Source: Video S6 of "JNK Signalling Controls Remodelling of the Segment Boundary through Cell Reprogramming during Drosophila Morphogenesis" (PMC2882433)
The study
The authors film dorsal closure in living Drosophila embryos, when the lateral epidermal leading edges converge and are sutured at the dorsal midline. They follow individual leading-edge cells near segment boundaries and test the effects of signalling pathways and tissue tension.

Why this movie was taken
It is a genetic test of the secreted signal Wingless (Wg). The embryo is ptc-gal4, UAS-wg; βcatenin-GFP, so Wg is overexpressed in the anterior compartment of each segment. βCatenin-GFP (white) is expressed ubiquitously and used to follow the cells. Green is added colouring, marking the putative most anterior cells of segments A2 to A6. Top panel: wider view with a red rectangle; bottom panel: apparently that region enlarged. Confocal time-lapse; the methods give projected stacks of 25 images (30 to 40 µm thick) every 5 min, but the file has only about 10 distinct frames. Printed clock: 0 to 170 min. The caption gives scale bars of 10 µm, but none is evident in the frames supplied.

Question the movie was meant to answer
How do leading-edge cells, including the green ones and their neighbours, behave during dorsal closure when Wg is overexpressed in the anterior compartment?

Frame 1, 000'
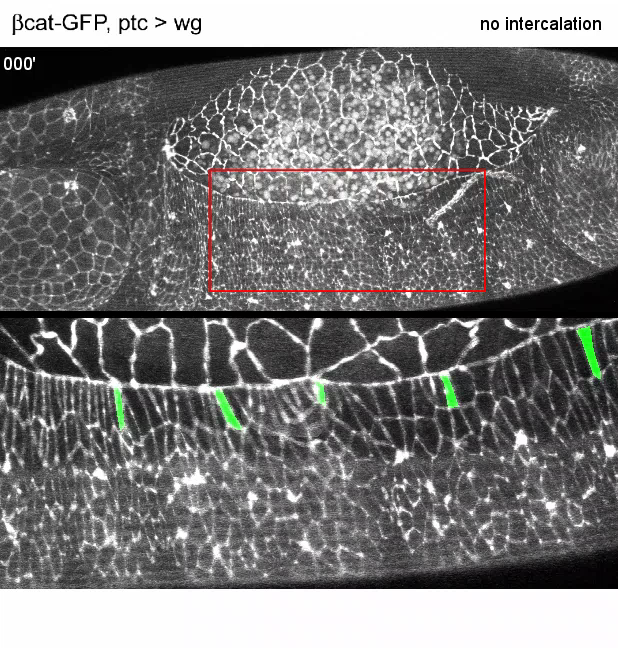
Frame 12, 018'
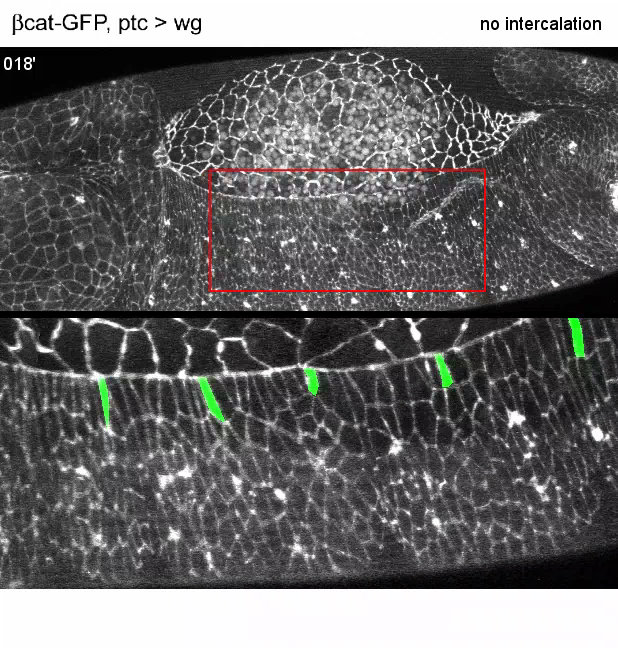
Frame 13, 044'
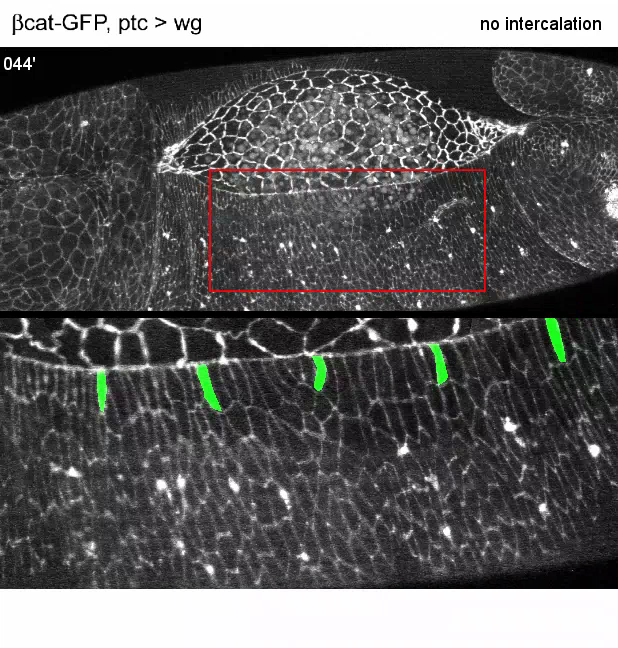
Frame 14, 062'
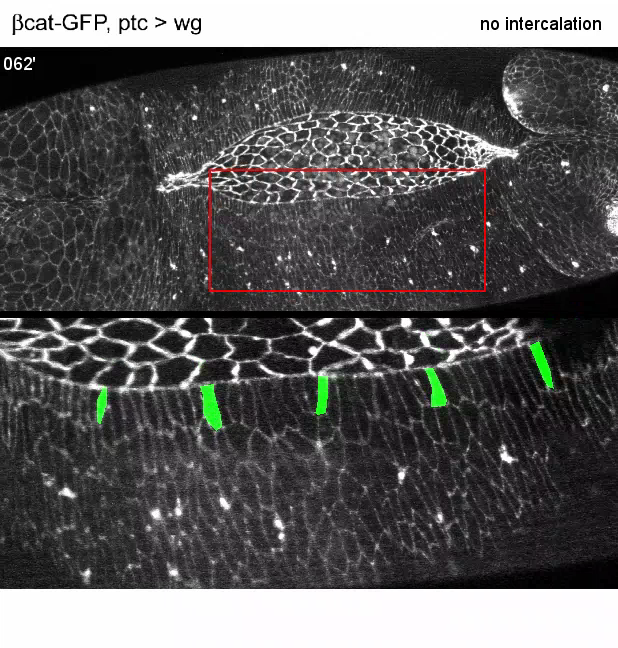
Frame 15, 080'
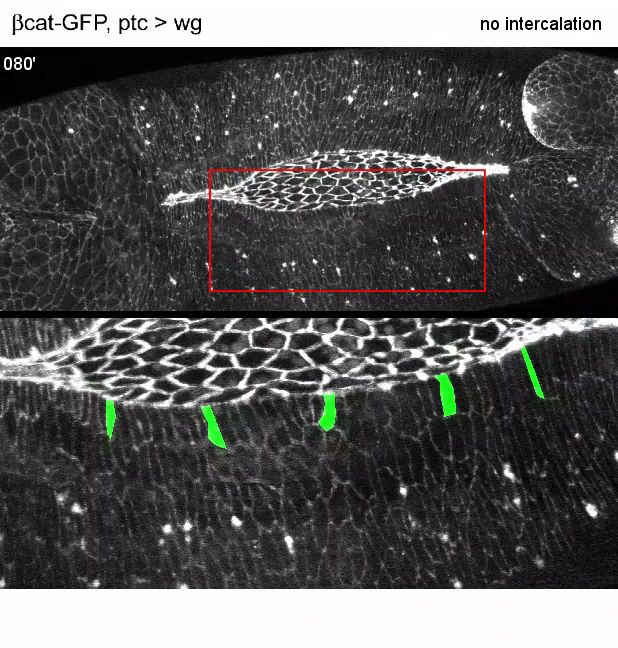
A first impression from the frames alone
One segment interval lengthens throughout closure while the edge as a whole shortens, next to an initially disordered patch. From 000' to 098' the distance between the dorsal ends of the second and third marked cells grows by roughly a quarter (read from the contact sheet). Over the same time the third-to-fourth interval shrinks by nearly a third and the whole marked span falls by about an eighth. The step-by-step notes called this growth slight and missed the cumulative trend. By 170' this interval is still nearly a fifth above its starting width, while the other three are only about 6% above theirs. The growing interval contains the short, crowded cells seen on the anterior flank of the third marked cell at 000', which is beside a putative segment boundary, where insertion occurs in wild type. Cells widening or a crowded patch unfolding could explain it. So could one or two cells that first lay partly behind the edge gaining full contact with the amnioserosa. It is therefore the most important place to test the printed 'no intercalation'.

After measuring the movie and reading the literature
Edge stretch widens temporarily, no insertion seen
In one fly embryo, one stretch of the closing skin edge grew by about a fifth to a quarter and then shrank back, while the most frequent count stayed at nine cells, so cells growing wider is the likeliest cause, although the counting method can miss very thin new cells.

Limits first. My cell counter was tested on a wild-type movie where inserting cells are painted, and it agreed with the painting in only 8 of 24 frames. It usually missed one newcomer while newcomers were thin wedges, and found three or more cells in the last five frames, when they were broad. Individual cells could not be tracked, because the file's frames are 14-27 minutes apart. I therefore cannot prove that no cell entered the edge.

The lengthening itself is real. In an embryo overexpressing Wingless, the stretch between marked cells 2 and 3 grows 19-29% from 000' to 098', depending on the reference point. The next stretch loses about 30% and the marked span 13%. The enlarged panel keeps a constant scale. The 098' panel is retouched, but growth comes earlier. It is temporary: at 125' the stretch is within a few percent of its start, and at 170' the first stretch has gained more.

The reader asked whether a cell had slipped in. Nine is the commonest count at 6 of 6 timepoints from 000' to 098', in 394 of 480 detector settings, and again at 125'. The 062' frame is ambiguous between eight and nine, and 49 of 480 settings give ten or more. Three narrow cells in the middle widen from about 23 to 37 pixels by 080'; at 098' the posterior three have gained slightly more. A cell thin enough to be missed would add little to an 18-pixel gain. Widening of resident cells is therefore the best explanation, at about 75%; a missed or offset insertion keeps about 15%.

Uneven stretches are not special to this genotype. In the wild-type movie one interval rises 9-21% while another falls about 24%, although insertions occur there too.

The paper's Fig 5C reports few, not zero, intercalations in ptc>wg, and its text says width is constant on average with slight oscillations. The nearest paper opened, PMC6469929, shows that segment widths during closure are adjusted by interface length and cell shape as well as by cell addition. What remains new is one interval in one embryo.

Conclusion: a correct measurement with a probably ordinary cause. The data do not contradict the printed 'no intercalation', and do not prove it. Why the cells widen, and whether Wingless matters, is untested.

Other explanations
1. One cell inserts but is missed, or is offset by one lost. For: the control shows thin wedges are missed; the 000' patch is blurred; ten or more in 49/480 settings. Against: no lasting rise in count; the short cells next to mark 3 already touch the edge at 018'; a missed thin cell could not by itself supply 18 px. Probability 0.15.
2. Projection or tilt is the main cause. For: the embryo rolls and the dome flattens; no surface-corrected measurement is possible from this file. Against: neighbouring intervals change in opposite directions at fixed display scale. Probability 0.07.
3. A mark moved to another cell between frames. Against: mark 3 stays by the same-looking amnioserosa junction from 000' to 080', and the count is stable. Probability 0.03.
4. Retouched 098' panel: affects only that frame. It cannot explain 000'-080'.
5. A Wg-specific effect as the underlying cause: untested; wild type also varies.

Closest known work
Nearest: PMC6469929 (opened). It measures segment and compartment widths and edge cell numbers through closure; width is adjusted by interface length and cell shape as well as by cell addition. Same: edge width changing with no evident change in cell number. Differs: compares opposite flanks, no Wg overexpression. Left as new: only this one interval's temporary growth in one ptc>wg embryo.
PMC2882433 (source, opened): average width constant with slight oscillations; few intercalations in ptc>wg.
PMC5344535 (opened at passages): Wg polarises and elongates edge cells; nothing on interval length in the passages read.
PMC1864829 (Peralta 2007) could not be opened.

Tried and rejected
Zoom or re-crop (rejected). Growth only from tilt of the marks' tips (rejected: +19% between borders). Insertion: looked for, not seen, but not excluded because the positive control failed in 16 of 24 frames. My earlier statement that the detector separates inserted cells rested on one frame and is withdrawn. Counting after 125' failed. Interval 3-4 gives 8-10 early and 7-8 at 098', and interval 1-2 eight then seven, but the 098' panel is retouched, so not read as cell loss; it does show that the count is not exact to one cell. Literature searches returned no paper tracking interval length in ptc>wg.

